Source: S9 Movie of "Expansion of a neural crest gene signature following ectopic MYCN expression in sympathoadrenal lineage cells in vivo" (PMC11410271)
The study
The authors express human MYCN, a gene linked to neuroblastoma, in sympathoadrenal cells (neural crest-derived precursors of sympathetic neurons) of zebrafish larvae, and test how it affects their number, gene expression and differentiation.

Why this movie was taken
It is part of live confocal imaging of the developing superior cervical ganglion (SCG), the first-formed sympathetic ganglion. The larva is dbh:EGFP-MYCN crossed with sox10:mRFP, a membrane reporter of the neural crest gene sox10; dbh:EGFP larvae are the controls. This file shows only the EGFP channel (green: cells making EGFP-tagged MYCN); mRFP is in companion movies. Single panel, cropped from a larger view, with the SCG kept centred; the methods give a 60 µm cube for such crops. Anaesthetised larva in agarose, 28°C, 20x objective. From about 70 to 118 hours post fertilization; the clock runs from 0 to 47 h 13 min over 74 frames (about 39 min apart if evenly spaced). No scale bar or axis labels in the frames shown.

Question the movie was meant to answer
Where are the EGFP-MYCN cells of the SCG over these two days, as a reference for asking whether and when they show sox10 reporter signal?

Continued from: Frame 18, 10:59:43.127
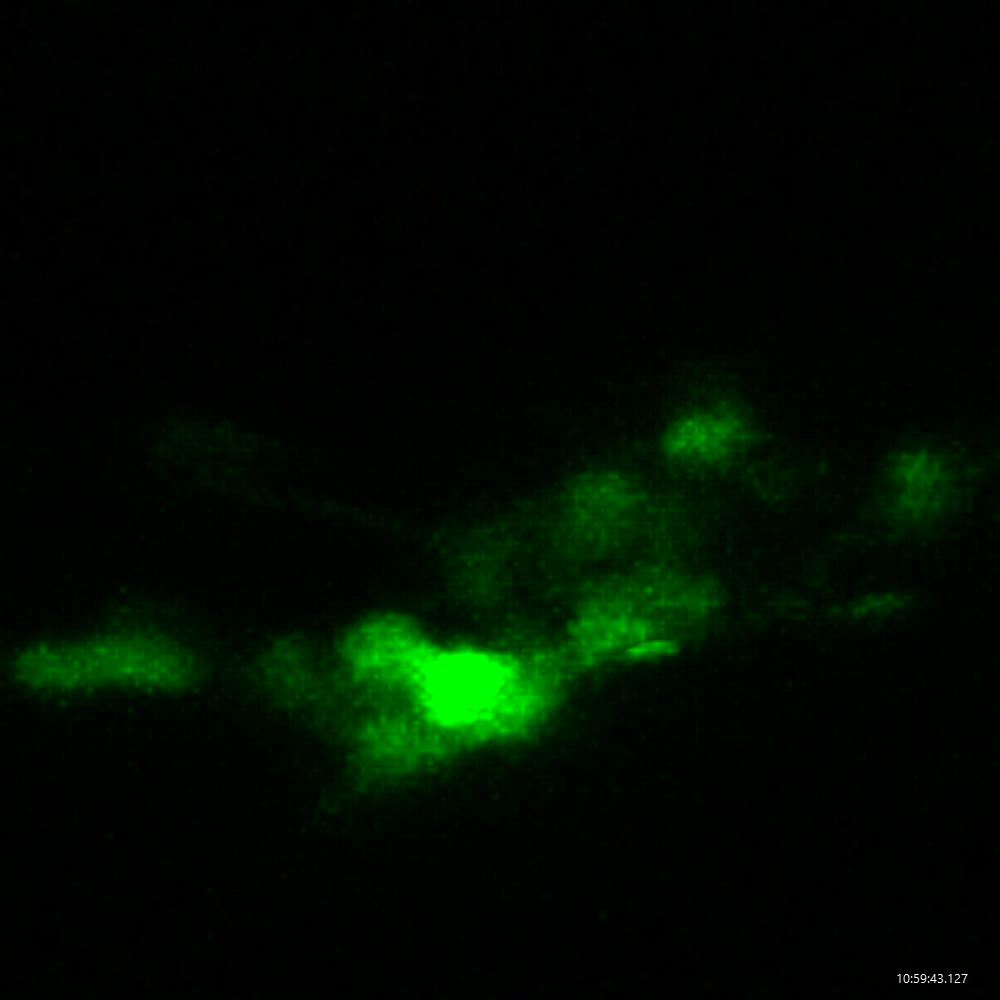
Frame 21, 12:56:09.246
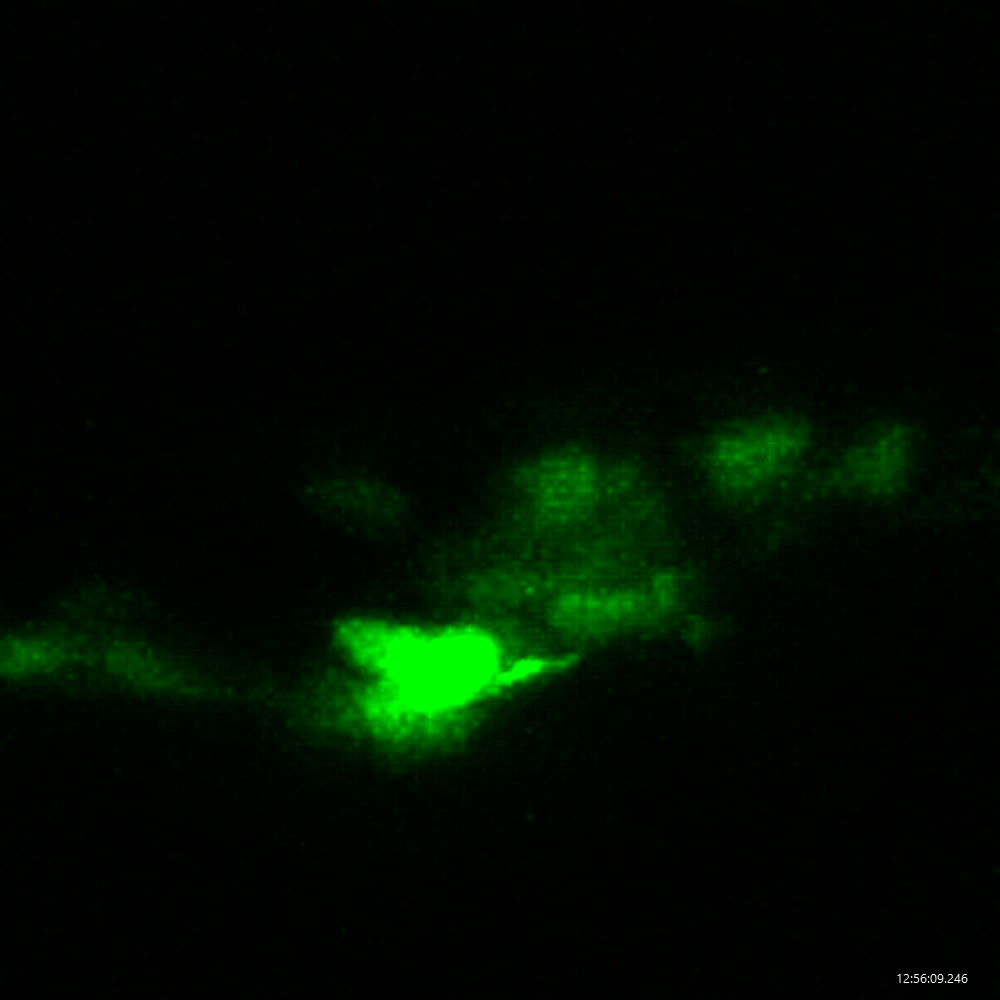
The ganglion's core is regrouping around its strongest EGFP-MYCN cell while the second dim outlying cell appears to migrate toward the ganglion. Two lobes flank the bright cell like a fork, and the upper is a distinct body at 12:17. By 12:56 that body has largely merged with the bright cell into one saturated mass. Tighter packing, overlap in depth or more tagged protein could explain this; no division is resolved.

The core also reaches along the underside of the weaker cells, with a broad taper at 12:17 and a short, bright spike at 12:56. The distant fibre appears bent and beaded at 11:38, then only a small spot remains, suggesting a neurite retracting or leaving focus. Outgrowth therefore looks repeated, but no stable axon is established.

The dim cell's faint process points at the weaker cells, and its body follows stepwise, from about 33 to 17 µm from the core's centre in two hours, as in leading-process migration. The earlier newcomer can no longer be told apart within the weaker group, which is broader. The two flanking bodies draw closer, and the rod-like cell stretches, regaining a thin tail toward the core.

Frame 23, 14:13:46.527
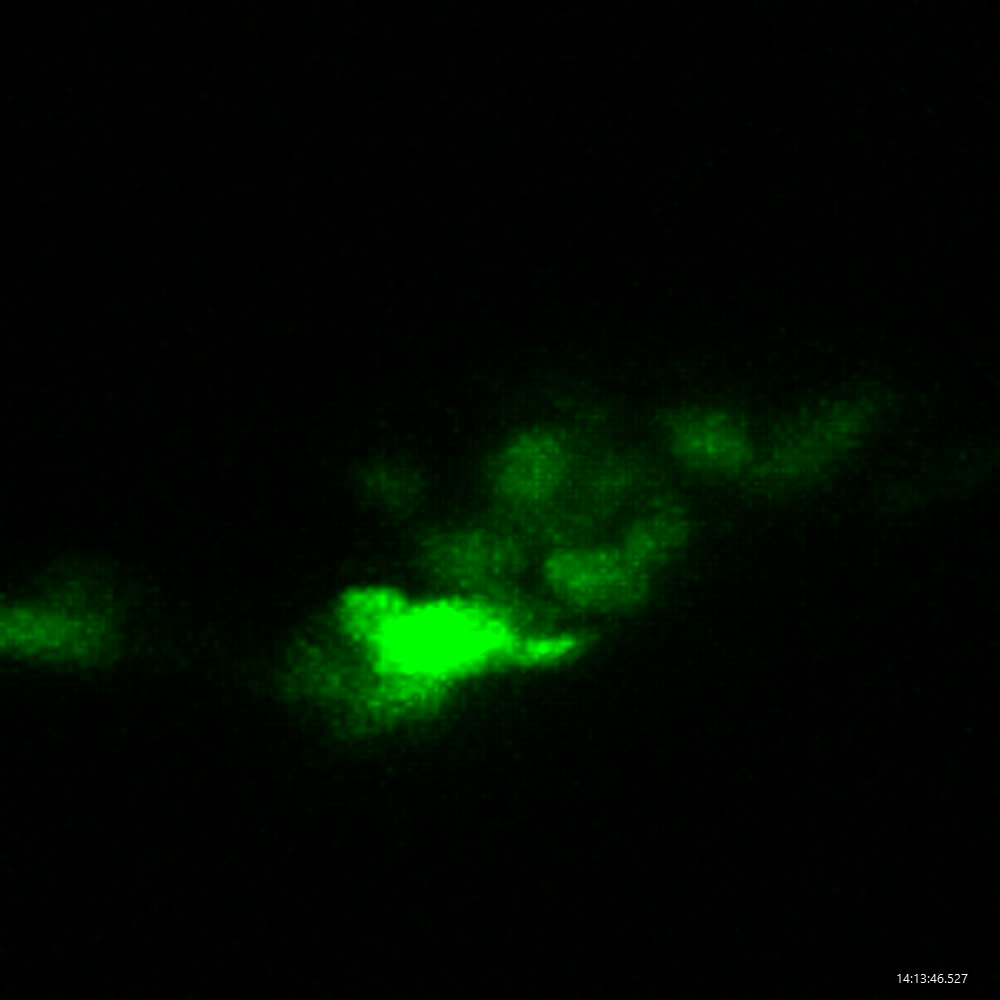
The strongest EGFP-MYCN cell in the ganglion's core is becoming polarised along a short process. It rounds into a compact oval at 13:34, with an adjacent lobe distinct again, then stretches by 14:13 so that its body tapers into the process. The earlier merger therefore looks like temporary packing or overlap. The process keeps its direction and similar length for about 78 minutes, while its end frays and then thickens, perhaps like a growth cone. This strengthens the case for a neurite from a strongly MYCN-expressing cell, but it shows no clear net extension. No division is visible.

Beside it, the weaker cells separate into clearer rounded bodies, probably by loosening contacts. The rod-like cell loses most of its tail toward the core, so its reach was transient; its far end now lies outside the crop, so its length cannot be judged. The dim outlying cell edges closer to the ganglion but becomes rounder and fainter. Of the two flanking cells, the inner briefly extends a fine process toward the ganglion, while the outer elongates and nearly meets it.

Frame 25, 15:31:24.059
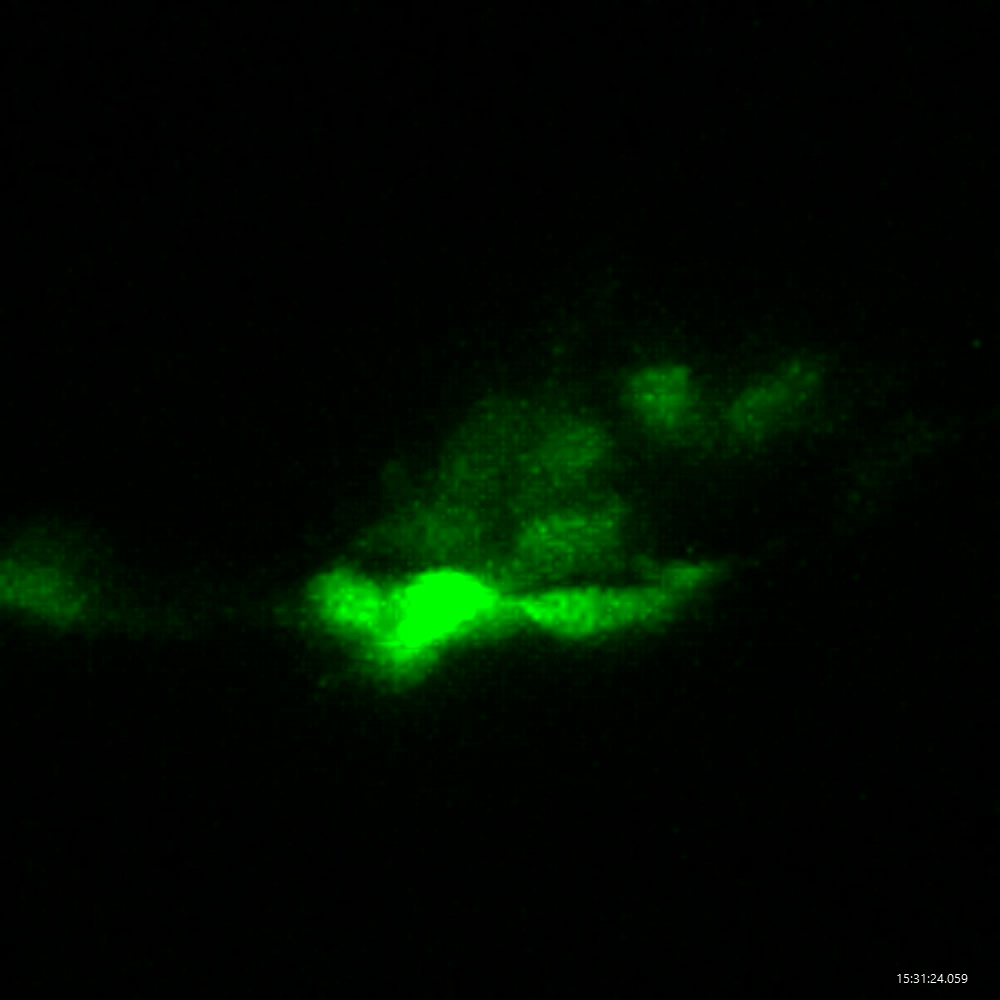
The ganglion's core appears to be sending out a whole cell, not just a neurite. Where a short process stood, a cell-sized body with strong EGFP-MYCN signal now lies, joined to the brightest cell by a thin neck. By 14:52 it is a diamond with a faint fibre leading away; by 15:31 it is a spindle whose thickened tip lies along that fibre's path. A cell body following its leading process would explain this order. A swelling neurite, or a neighbour coming into focus, is less easily excluded than division, for which no rounded pair is seen. The process and "growth cone" I credited to the brightest cell may therefore have been this cell's narrow end.

The core's bright centre dims, then saturates again as its side lobe separates. The weaker cells blur and regroup. The dim outlying cell reaches their edge and by 15:31 is only a faint bump on it, so it has probably joined the ganglion, although it is also losing focus. The two flanking cells part again, so their near-contact was brief.

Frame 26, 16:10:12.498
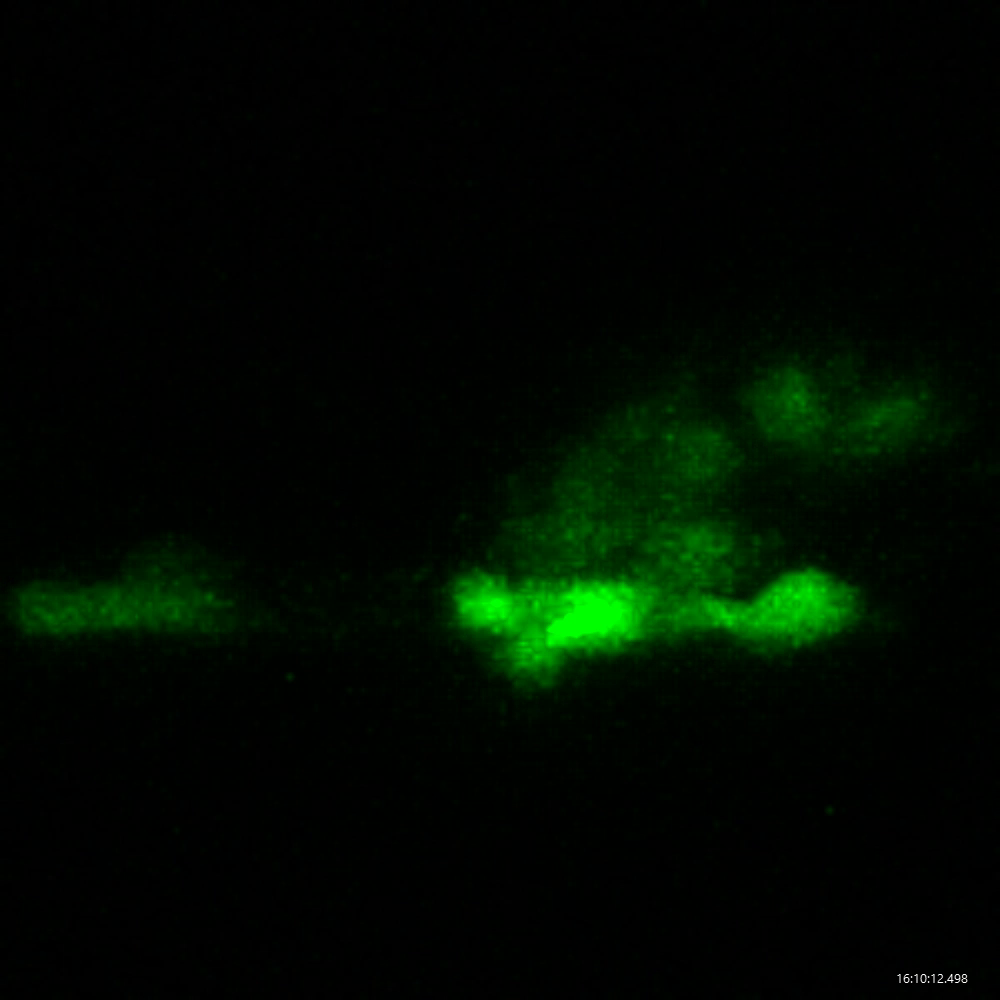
The cell leaving the ganglion's core seems to move its body forward into its own leading end. After allowing for the displacement all cells share, its outer tip has barely advanced, but most of its EGFP-MYCN signal has shifted outward from the middle of the spindle into a rounded body at the tip, leaving a dim, narrow stalk back to the core. Migrating neural precursors elsewhere often advance this way, extending a process and then pulling the nucleus and cell body into it. That order supports whole-cell movement over a swelling neurite, although one step does not show that the cell will detach, and the fibre ahead of it is no longer visible.

The core keeps its side lobe and lower bulge, while its saturated patch shrinks to a slanted strip. The weaker and flanking cells dim too, so a change in focus is likelier than loss of tagged protein. More of the rod-like cell is in view, so its apparent lengthening is not evidence of growth.

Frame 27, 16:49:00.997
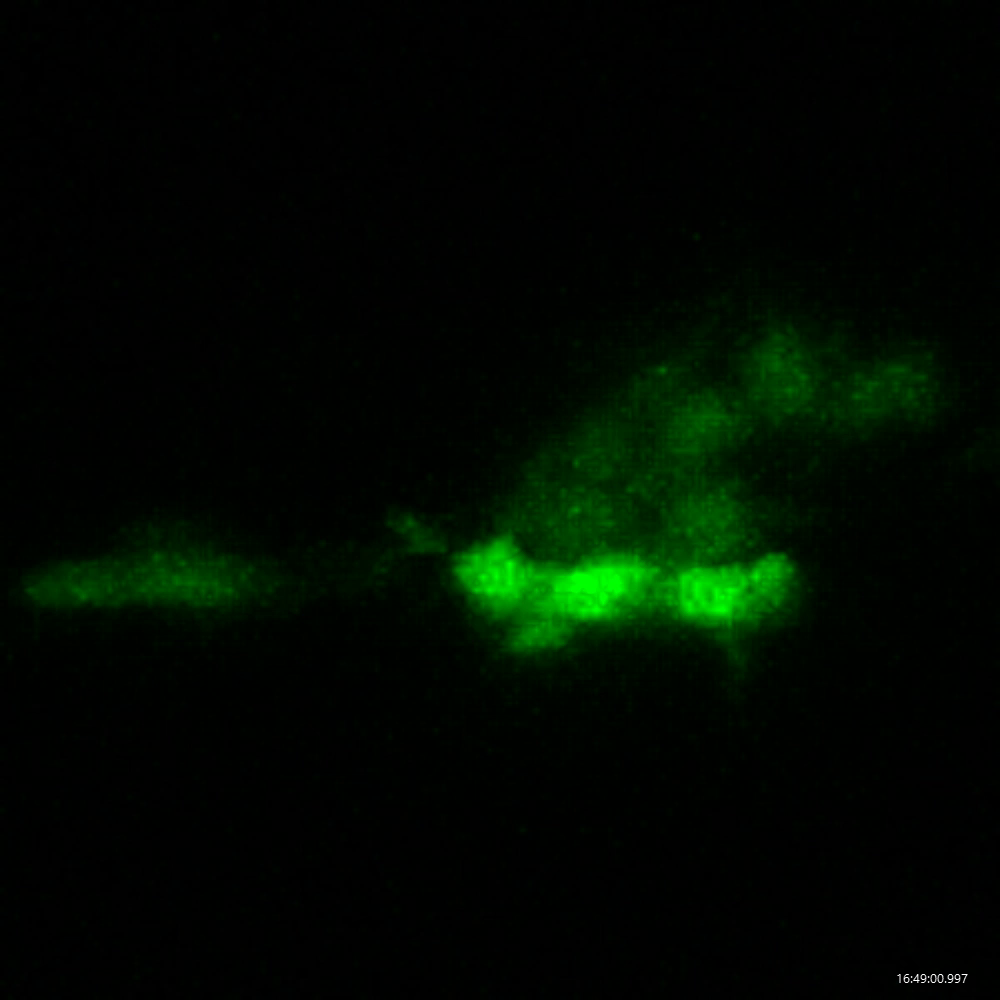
The cell that seemed to be leaving the ganglion's core has pulled back toward it, so its forward step did not lead to detachment. Relative to the core, its outer tip has retreated and most of its EGFP-MYCN signal now lies where the narrow stalk was, separated from the core by only a short, dim gap. My reading of directed departure now looks too strong; back-and-forth movement, perhaps by elastic recoil or actomyosin contraction while contact with the core persists, fits better. The body now has a larger bright part and a small outer lobe, which could be a shortened leading end or an overlapping neighbour; their inequality and the absence of a seen rounding step give no support for division.

A faint, fine process now points from this cell away from the weaker group, across the strand's axis, suggesting that it is probing a new direction. At the core's opposite end, the side lobe has grown a blunt point, and a detached, faint streak lies just beyond it toward the rod-like cell, possibly a protrusion from either.

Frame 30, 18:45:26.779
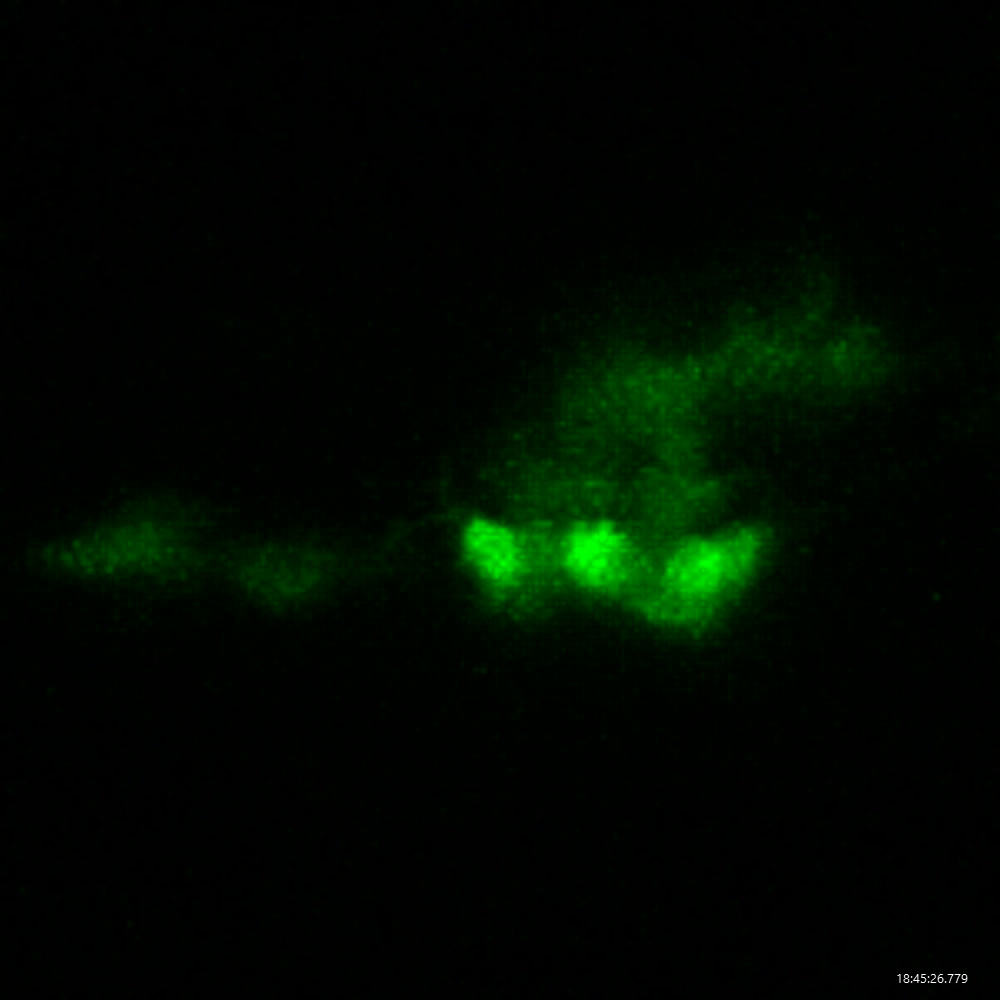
The ganglion's core is settling into a row of three strongly EGFP-MYCN-positive bodies, probably adjoining cells linked by dimmer material. The body that had reached outward draws in its far tip mainly by 17:27; its spacing from the brightest cell then changes little, so it has rejoined the row rather than departed. Its fine process broadens, then disappears as the underside swells, and by 18:45 the body is a wedge aimed along a different diagonal, as if repolarising. Three bodies were already present at the start, so their sharper separation is not evidence of division.

At the opposite end, the side lobe sends out a forked thread at 17:27 that fades to a faint line toward the rod-like cell, consistent with exploratory outgrowth. That "rod" tilts, pinches and becomes two bodies, the nearer one shifted toward the core. I may have been treating two overlapping cells as one; division is possible, but no rounding was seen. The weaker and flanking cells blur into a band, probably through overlap or focus.

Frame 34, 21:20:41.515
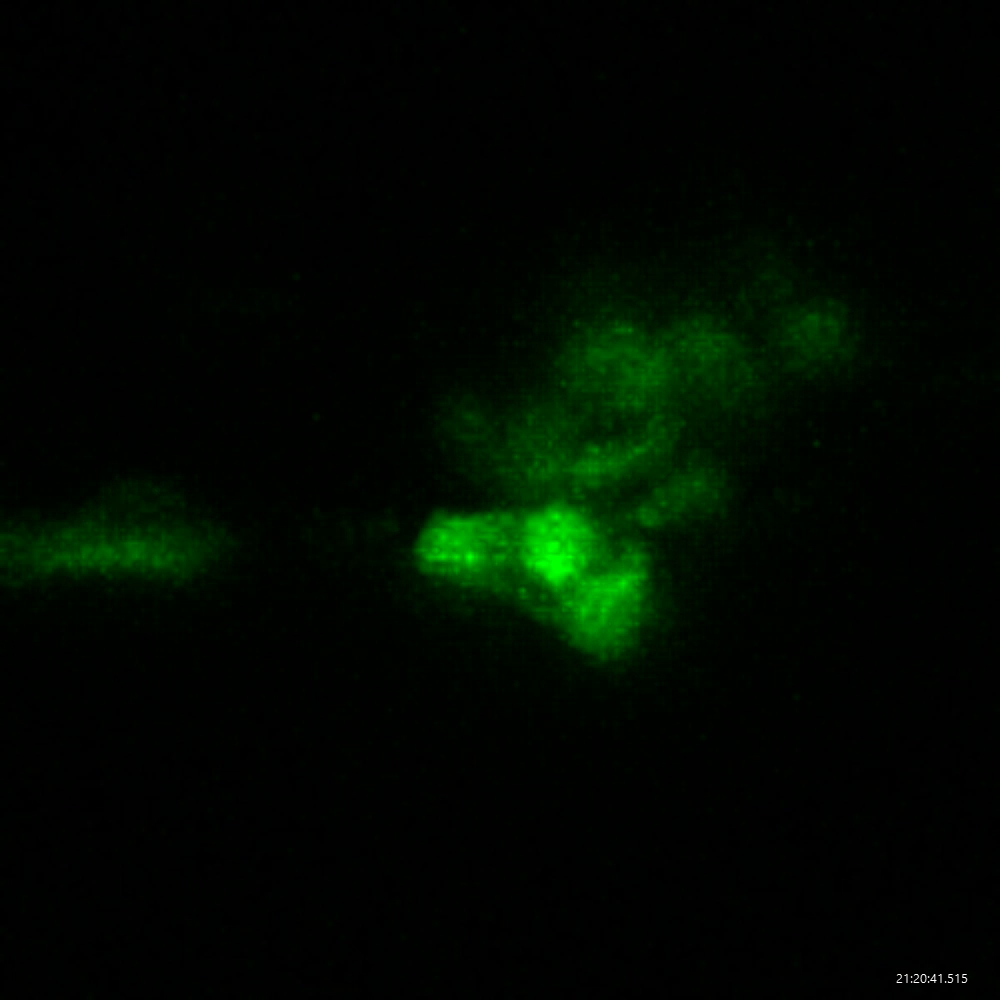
The ganglion's core is folding into a tighter cluster as its once-outreaching cell moves around the brightest one. That cell first extends a tail beneath its neighbour at 19:24, rounds up by 20:03, then shifts mostly by 20:41 to a diagonal position closer to and below it. By 21:20 it is a wedge against the neighbour's flank. This order fits crawling along a neighbour while contact is kept, perhaps using the tail for adhesion. The opposite side lobe keeps its spacing from the brightest cell while the link between them fills in. No division is visible.

The side lobe's threads turn steeply and look beaded at 19:24, then vanish, so they again look exploratory. The two bodies that came from the "rod" rejoin into one ribbon whose near end draws away from the core, weakening division and favouring sliding cells or a temporarily pinched one. The weaker cells resolve into rounded bodies and an elongated cell above the core, from rearrangement or better focus. One dim rounded cell stands at the corner where the second outlying cell had faded, so that cell has probably stayed with the ganglion. The former strand is now about as deep across its axis as it is long.

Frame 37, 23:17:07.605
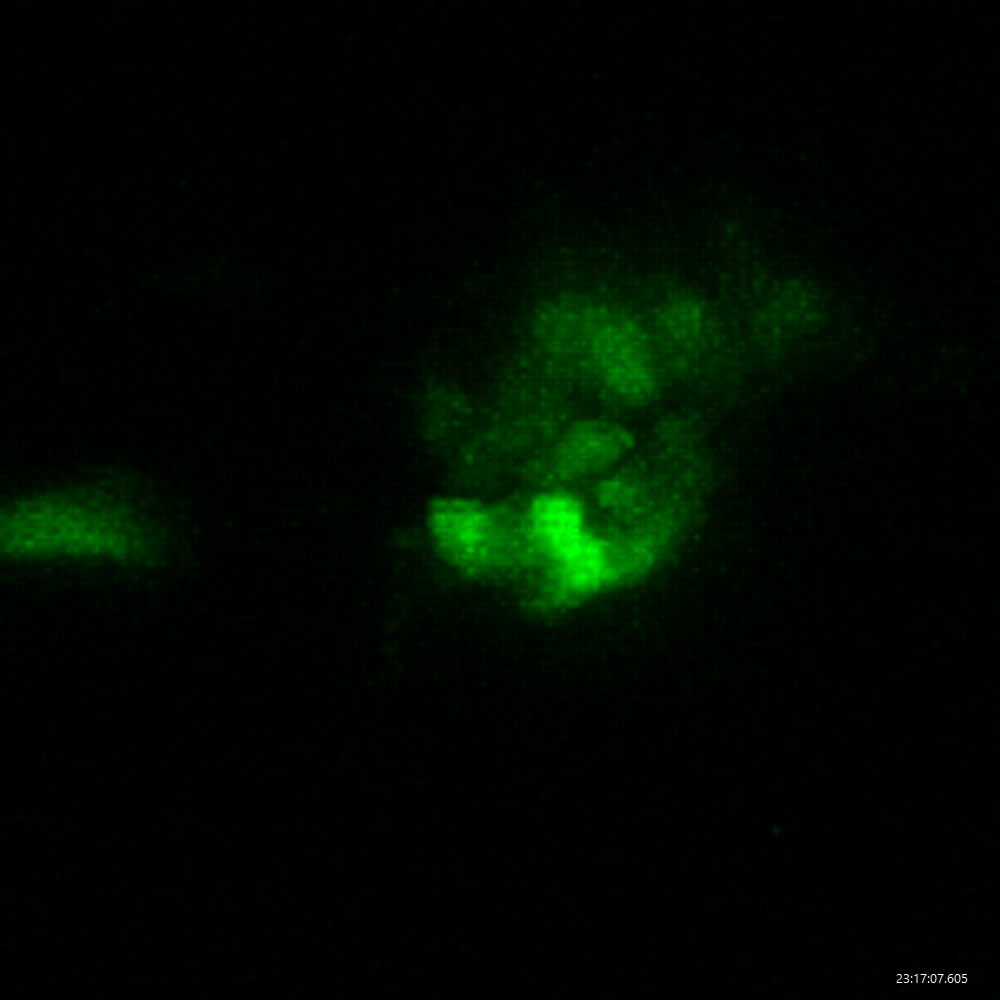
The ganglion's core is closing up against its weaker neighbours as the once-outreaching cell keeps moving around the brightest one. That cell slides beneath its neighbour by 21:59, then broadens along a diagonal toward the weaker cells by 22:38. By 23:17 strong EGFP-MYCN signal runs unbroken from the brightest cell into it, and a dimmer band curves up from there to cup a small rounded body. Crawling and spreading along neighbours, with contact maintained by adhesion, would explain this; the saturated bar is probably two overlapping cells rather than a division figure, and the band may include the dim neighbour.

The side lobe holds its spacing from the brightest cell, suggesting a stable attachment. Above the core, the elongated cell shortens into a compact oval, although sharper focus may contribute. The ribbon's near end draws farther from the core, mostly before 22:38, then stalls; its far end lies outside the crop, so retraction and whole-cell movement cannot be separated.

